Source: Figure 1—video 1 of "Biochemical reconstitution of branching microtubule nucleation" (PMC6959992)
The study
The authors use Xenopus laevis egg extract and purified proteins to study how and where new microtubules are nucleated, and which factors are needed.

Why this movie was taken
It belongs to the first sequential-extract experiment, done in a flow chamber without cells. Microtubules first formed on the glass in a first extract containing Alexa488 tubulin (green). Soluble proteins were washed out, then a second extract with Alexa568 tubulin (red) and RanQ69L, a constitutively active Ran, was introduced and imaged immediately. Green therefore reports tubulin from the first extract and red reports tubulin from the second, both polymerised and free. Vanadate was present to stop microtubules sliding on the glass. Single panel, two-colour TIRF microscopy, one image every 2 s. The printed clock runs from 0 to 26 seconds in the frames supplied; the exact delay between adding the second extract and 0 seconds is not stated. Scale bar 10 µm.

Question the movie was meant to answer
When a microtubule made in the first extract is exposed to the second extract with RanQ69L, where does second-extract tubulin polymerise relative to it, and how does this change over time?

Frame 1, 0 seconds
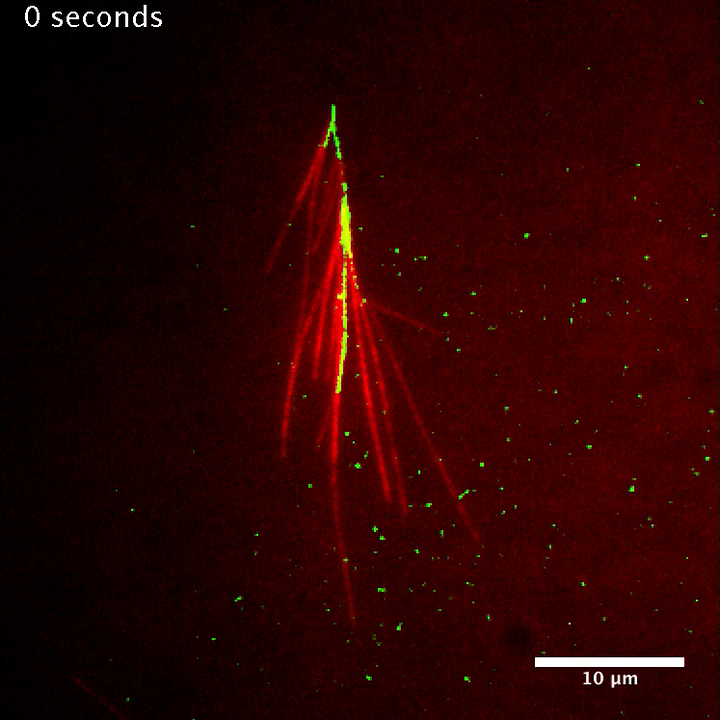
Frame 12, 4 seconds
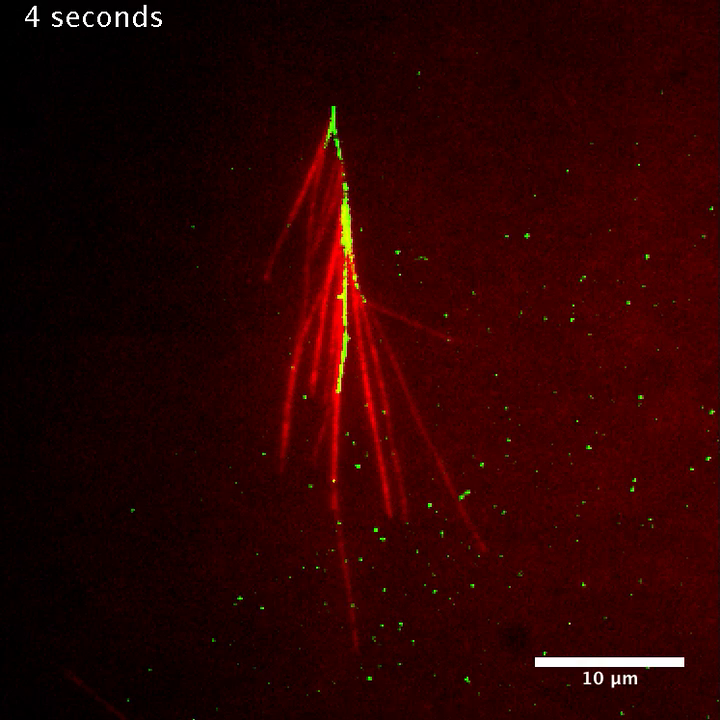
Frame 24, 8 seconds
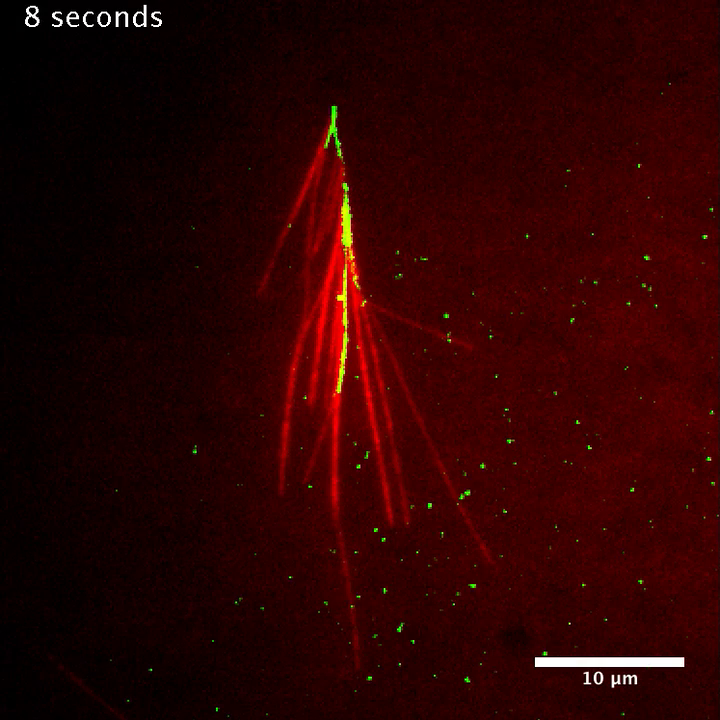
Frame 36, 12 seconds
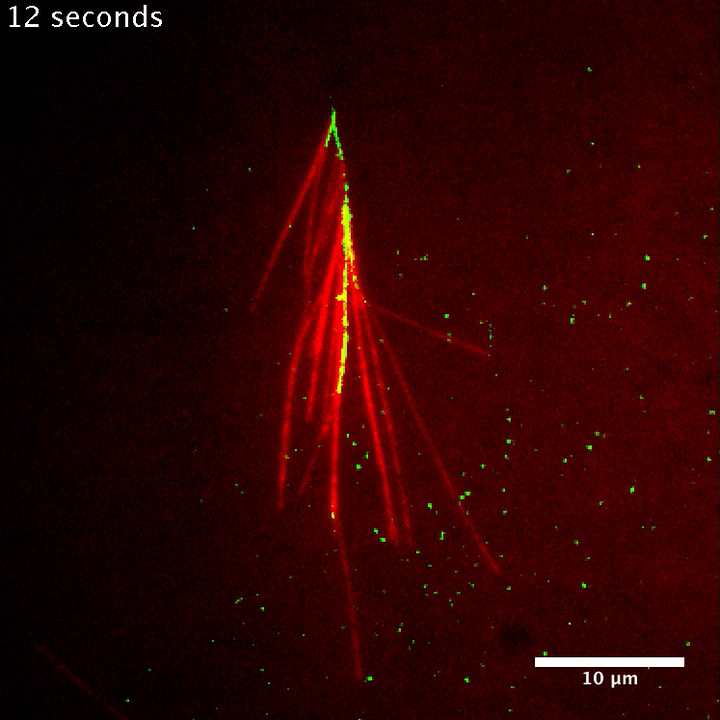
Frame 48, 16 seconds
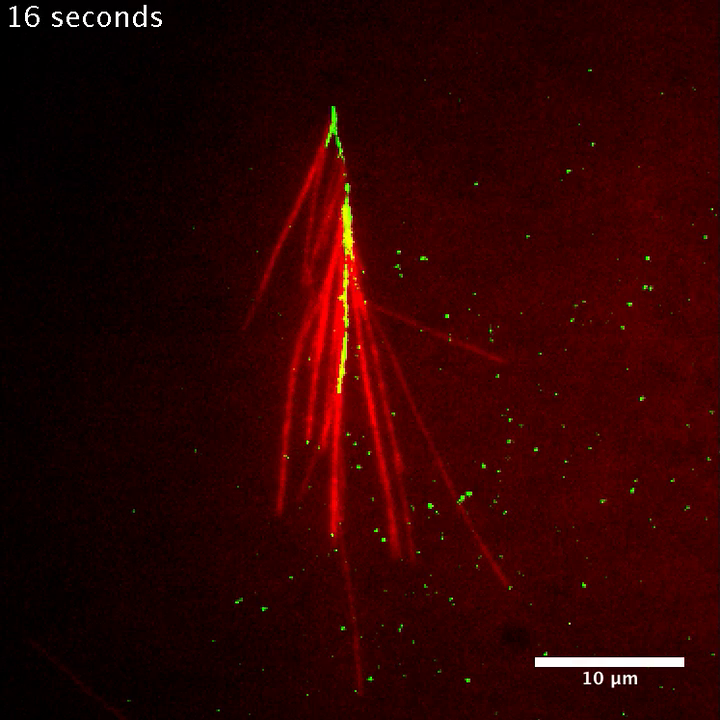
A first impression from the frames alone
The steep filament turns too sharply at its base to be a simple extension of the side strand. Seen: the Alexa488 side strand runs roughly 20 degrees from the mother's axis, while the Alexa568 filament leaves its end at roughly 65-70 degrees (approximate, read from the contact sheets). That is an abrupt turn of nearly 50 degrees, and it holds while the filament grows. By contrast, the fork-prong filament runs nearly collinear with its Alexa488 prong, as end extension should. Established: microtubules are stiff and do not normally kink that much over a micrometre without damage or force. Inference: the steep filament is less likely to be an old end elongating, as the notes suggested, and more likely an unusually steep branch, a microtubule captured there, or a lattice broken and kinked at the old-new junction. A steep branch would be atypical of the shallow geometry expected in extract.

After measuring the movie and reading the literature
Steep filament is probably separate, not a kink
In one movie, a microtubule leaving the end of a short side strand at a wide angle (about 46-53 degrees) is probably a separate, later-born filament, because older and longer filaments already continue that strand almost straight; whether it truly branched there could not be tested.

What could not be tested comes first. This is one filament in one movie, its birth precedes the first frame, and no nucleation factor is labelled. That it branched from the strand is therefore inference.

The geometry is real. At 14 of 14 time points the steep second-extract filament lies 65-67° from vertical. The green strand lies at about 18°, or 14-21° depending on whether its detached last punctum is included. The turn is 46-53°, against 5.5° at the one fork prong that serves as control. The filament starts at that last punctum and does not continue to the mother, where an injected line of equal brightness would have been seen.

The puzzle assumes that the steep filament is what follows the strand's end. It is not alone there. Two other red filaments, at 13° and 24-25°, continue the strand far more nearly straight. I cannot say which is the extension, but at 0 s they are already 15 and 18 µm long, against 5.7 µm. If growth was steady, the 24.5° filament began about 91 s before the movie, the mother's extension about 63 s (noisily tracked), and the steep filament about 20 s. An old end should start when new tubulin arrives. So the steep filament is best read as a separate and younger microtubule (about 0.85), and no kinked lattice is needed. Against this, growth may not have been steady: the slowest rate I obtained, itself unreliable, would put its start at -51 s, and an old end that shrank and regrew would also look young.

Late in the movie the base seems to slide outward. That is another shallow filament growing past it between 14 and 26 s, not a filament peeling off.

A wide branch near the strand's end is my first choice (about 0.55). A microtubule captured or lying there by chance is a serious second (about 0.30): extract branch angles in 339 events have median 0° and standard deviation 9°, and the punctum at the base may be a stuck fleck.

The paper does not describe this junction. Its Figure 1A shows a similar steep filament in extract, by eye, and Figure 3F plots a broad tail of angles for purified proteins. Neither of the two other movies shows a steep filament at the end of a labelled strand.

The reader was right that this is probably not an old end elongating and that a steep branch is a candidate; the kink idea is not supported. It is a modest case of a known kind. Filming the wash-in with γ-tubulin labelled would settle it.

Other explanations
Chance alignment or capture of a microtubule born elsewhere, or on a glass fleck at the base: about 0.30. For: angle far outside the extract distribution; punctum detached from the strand; the source shows a spontaneous microtubule contacting a template. Against: coincidence with the strand end within 0.1-0.2 µm at all 14 time points, though this is one coincidence, not 14.
Shallow branch hidden along the strand and bent sharply at a fleck: about 0.08. For: bundle hides the first part; an outer strand appears to join the steep base late. Against: that strand is a growing front that appears after the steep filament and passes it.
Old end elongating with a kinked or broken lattice, including shrinkage and regrowth: about 0.06. For: base at the last green punctum. Against: straighter, older continuations exist.
Branch from the mother merely crossing the strand: about 0.01. Against: injection test.

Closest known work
PMC6959992 (source, opened): nearest. Wide branch angles plotted for purified factors, and a similar steep filament visible but undescribed in extract (Fig. 1A). Left as new: only the measured angle and relative age of this one filament in extract.
PMC6519983 (opened): same extract system; 339 angles, median 0°, s.d. 9°; first branches 10-30 s after adding augmin extract; no branching within 2.1 µm of the mother's plus end. This filament is an outlier to that distribution.
PMC6959987 (opened): Drosophila augmin/γ-TuRC, angles more varied than in vivo, attributed to settling on the coverslip.
PMC10881172 (opened): models branching at 5°; no measured wide branches in the passages read.

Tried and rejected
The late apparent shift of the base first suggested a filament peeling off the strand; crops and row profiles showed a new shallow filament instead, with steep-filament brightness unchanged. My first claim that the 24.5° filament is the extension was too narrow: the 13° filament fits the strand equally well. Tip tracking on straight or badly traced paths failed. Prong growth rates, prong angles in checks, and the 13° filament after 12 s are unreliable. Late green angles of 7-14° go with a tip punctum that fades at 18-24 s. The green channel is thresholded and saturated, so the strand's true end is uncertain.

